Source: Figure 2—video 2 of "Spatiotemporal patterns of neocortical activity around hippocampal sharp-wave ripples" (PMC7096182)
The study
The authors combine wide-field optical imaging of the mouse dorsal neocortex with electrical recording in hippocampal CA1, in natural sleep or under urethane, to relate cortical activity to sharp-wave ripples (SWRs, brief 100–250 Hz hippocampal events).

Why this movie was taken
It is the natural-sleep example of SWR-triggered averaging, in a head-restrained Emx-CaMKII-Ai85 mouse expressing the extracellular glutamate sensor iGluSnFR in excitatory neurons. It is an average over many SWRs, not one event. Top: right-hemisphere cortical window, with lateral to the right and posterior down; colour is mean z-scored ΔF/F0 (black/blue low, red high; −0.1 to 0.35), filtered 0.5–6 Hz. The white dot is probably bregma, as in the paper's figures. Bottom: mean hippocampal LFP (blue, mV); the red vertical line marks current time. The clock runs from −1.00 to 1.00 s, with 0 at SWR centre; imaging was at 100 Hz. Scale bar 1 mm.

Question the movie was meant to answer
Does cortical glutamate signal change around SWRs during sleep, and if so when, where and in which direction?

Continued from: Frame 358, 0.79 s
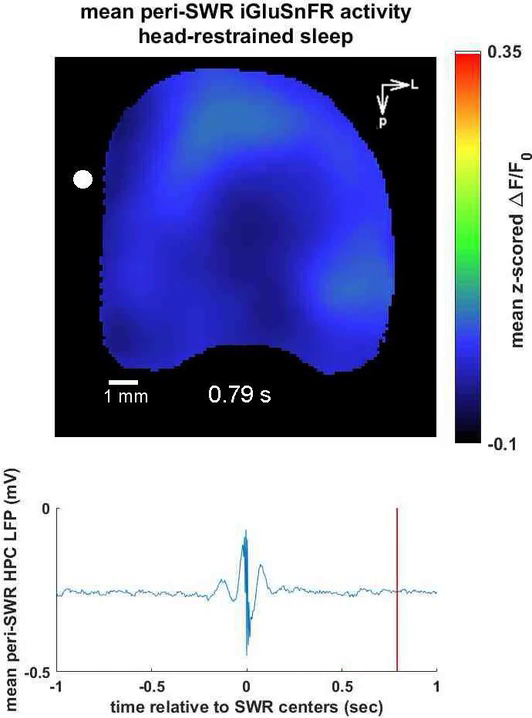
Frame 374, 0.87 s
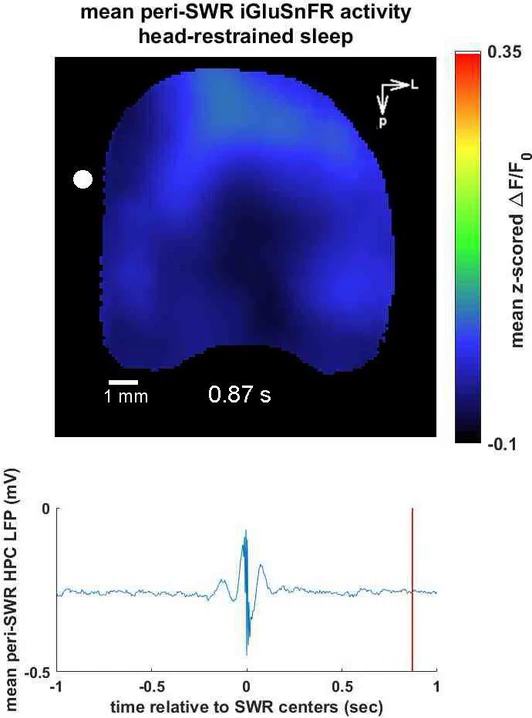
Central sensory and parietal networks keep losing excitatory release, as probable down states become more common there in the averaged events. The low deepens steadily from about -0.04 to -0.07 z and extends backward into probable visual cortex. The far-lateral margin also fades, from roughly 0.04 z to near its mean, so the last lateral remnant of post-ripple drive is ending. Retrosplenial cortex and the anterior midline strip fall by about 0.02 z, the midline strip to about -0.05 z, so the loss is widespread behind and medial to frontal cortex.

Frontal-motor cortex stays near 0.04 z while its elevation shifts forward and spreads weakly along the anterolateral margin. Its inputs therefore do not share the posterior decline, which argues against a uniform loss of arousal or thalamic drive.

The deepest low is now central, whereas just before the ripple it was posteromedial. The split therefore does not fully repeat the pre-ripple pattern, weakening the slow-cycle idea in my last note; filter undershoot and incomplete averaging remain possible. CA1's mean LFP stays flat, with no second average ripple accompanying this low.

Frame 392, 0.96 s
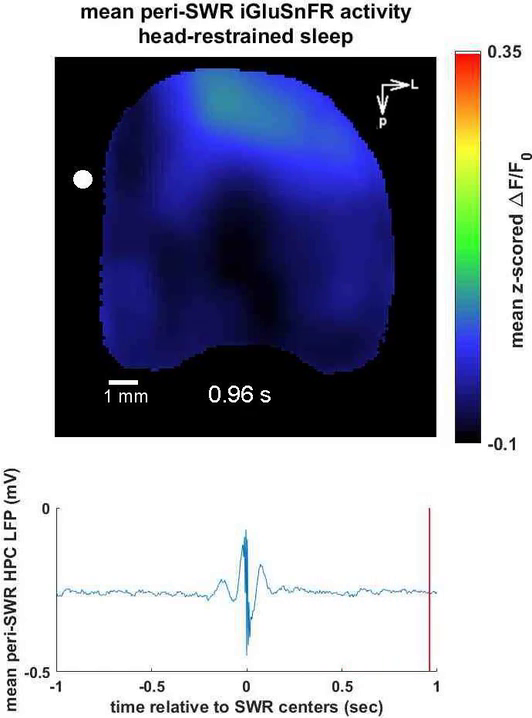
Frontal-motor cortex now gains a little excitatory drive while almost everything behind it keeps losing it, so the two network groups move in opposite directions. The frontal elevation strengthens from about 0.05 to 0.065 z at its peak and extends along the anterolateral margin, while its backward arm fades. The central low approaches the display floor, near -0.1 z; its posterior part, in probable parietal and visual cortex, darkens first, and the somatosensory core catches up by 0.94-0.96 s. Its descent is slowing, and the larger losses are now lateral and medial: far-lateral cortex slips from near its mean to about -0.05 z, and anterior retrosplenial cortex falls to about -0.06 z.

Frontal networks are probably in up states in more of the averaged events, and sensory ones in down states. The active frontal rise is not a simple undershoot of sensory drive, so it partly revives the slow-cycle idea, although the low remains more central than before the ripple. Both changes are far smaller than the retrosplenial surge, so incomplete averaging remains possible. CA1's mean LFP stays flat, with no second average ripple.

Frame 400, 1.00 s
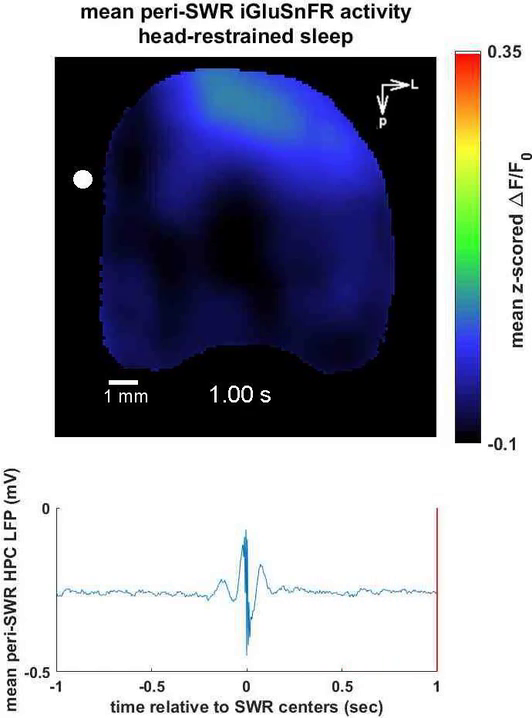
Sensory and midline networks keep losing excitatory release to the end of the averaged window, while frontal-motor cortex holds its gain near 0.06 z without strengthening. The somatosensory core of the low settles at the display floor and widens slightly. The midline strip beside the probable bregma mark and a patch between retrosplenial and central cortex darken to about -0.09 z. The low's posterior arm, in probable parietal and visual cortex, instead barely changes, so the areas behind frontal cortex are not all falling at the same rate. Down states are probably becoming more common medially, although these late changes remain small enough for incomplete averaging.

CA1's mean LFP stays flat. Across the movie, the largest ripple-locked change is therefore a widespread dip, then a retrosplenial surge peaking just before the ripple's centre and longer-lasting sensory activation. That order fits cortical up-state onset biasing ripple timing, but an average cannot separate this from a shared drive.

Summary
Neocortex and CA1 influence each other during sleep: cortical up and down states can bias ripple timing, and CA1 output can return to cortex. iGluSnFR reports local excitatory release, averaged here over many ripples. From -1.00 s, cortex stayed near its mean with weak regional shifts. From about -0.53 s, release fell across most cortex behind the frontal areas, midline and posterior before lateral, reaching the display floor by -0.39 s, probably as down states became more common. Recovery began laterally at about -0.37 s and accelerated after -0.24 s. Retrosplenial and midline cortex surged from about -0.16 s, passed the 0.35 z display ceiling near -0.04 s, then collapsed to about 0.08 z by 0.06 s. Central sensory cortex peaked at about 0.20 z, was still near 0.18 z at 0.13 s and declined slowly. The frontal-motor core stayed low around the ripple. Between 0.42 and 0.53 s most areas outside the central focus rebounded, far-lateral cortex most, to about 0.14 z. By 1.00 s, central and midline cortex were low again and frontal cortex modestly high.

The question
Yes: average cortical glutamate signal changes around sleep ripples, first down, then up. The widespread dip shows at -0.39 s, the medial-led rise at -0.13 s and the retrosplenial peak near -0.04 s; sensory activation continues at 0.06 and 0.31 s. Frontal-motor cortex is the main exception, being low around the ripple. The movie shows when, where and in which direction clearly for the large peri-ripple changes, but only partly for the weak early and late ones. It gives no event-to-event variability or shuffled control, clips the dip's depth, and the 0.5–6 Hz filter blurs onset times. Zero is the ripple's centre, and CA1's main mean deflection starts near -0.06 s, so the retrosplenial peak leads the centre but not that start. The movie cannot establish which structure drives the other.

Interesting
1. Retrosplenial release collapses while central sensory release persists (-0.04 to 0.06 s). Feedforward inhibition through the subiculum, described in awake mice (PMC7181800), or synaptic depression could end the midline surge. I am confident of the difference, unsure of its cause. Test: record retrosplenial interneurons and pyramidal cells around ripples, then silence the interneurons.

2. Frontal-motor cortex deepens to about -0.06 z at 0.06 s while most other cortex is active. Frontal networks may be in down states, or may receive ripple-related inhibition. The study's urethane glutamate example also shows frontal cortex falling below its mean after the ripple's centre while central cortex is high, so I am fairly confident of the opposition, less so of its meaning. Test: inspect single-event movies with frontal laminar recordings, and compare shuffled ripple times.

3. Most cortex except the central sensory focus brightens again at 0.42–0.53 s, far-lateral cortex most, with no second average ripple. This could be a later slow wave that a depressed central network fails to join, or a delayed association-cortex response. The urethane example is instead low at this time, and incomplete averaging is also plausible, so confidence is low. Test: repeat across mice, separate isolated ripples from clusters, and disrupt ripples in closed loop.

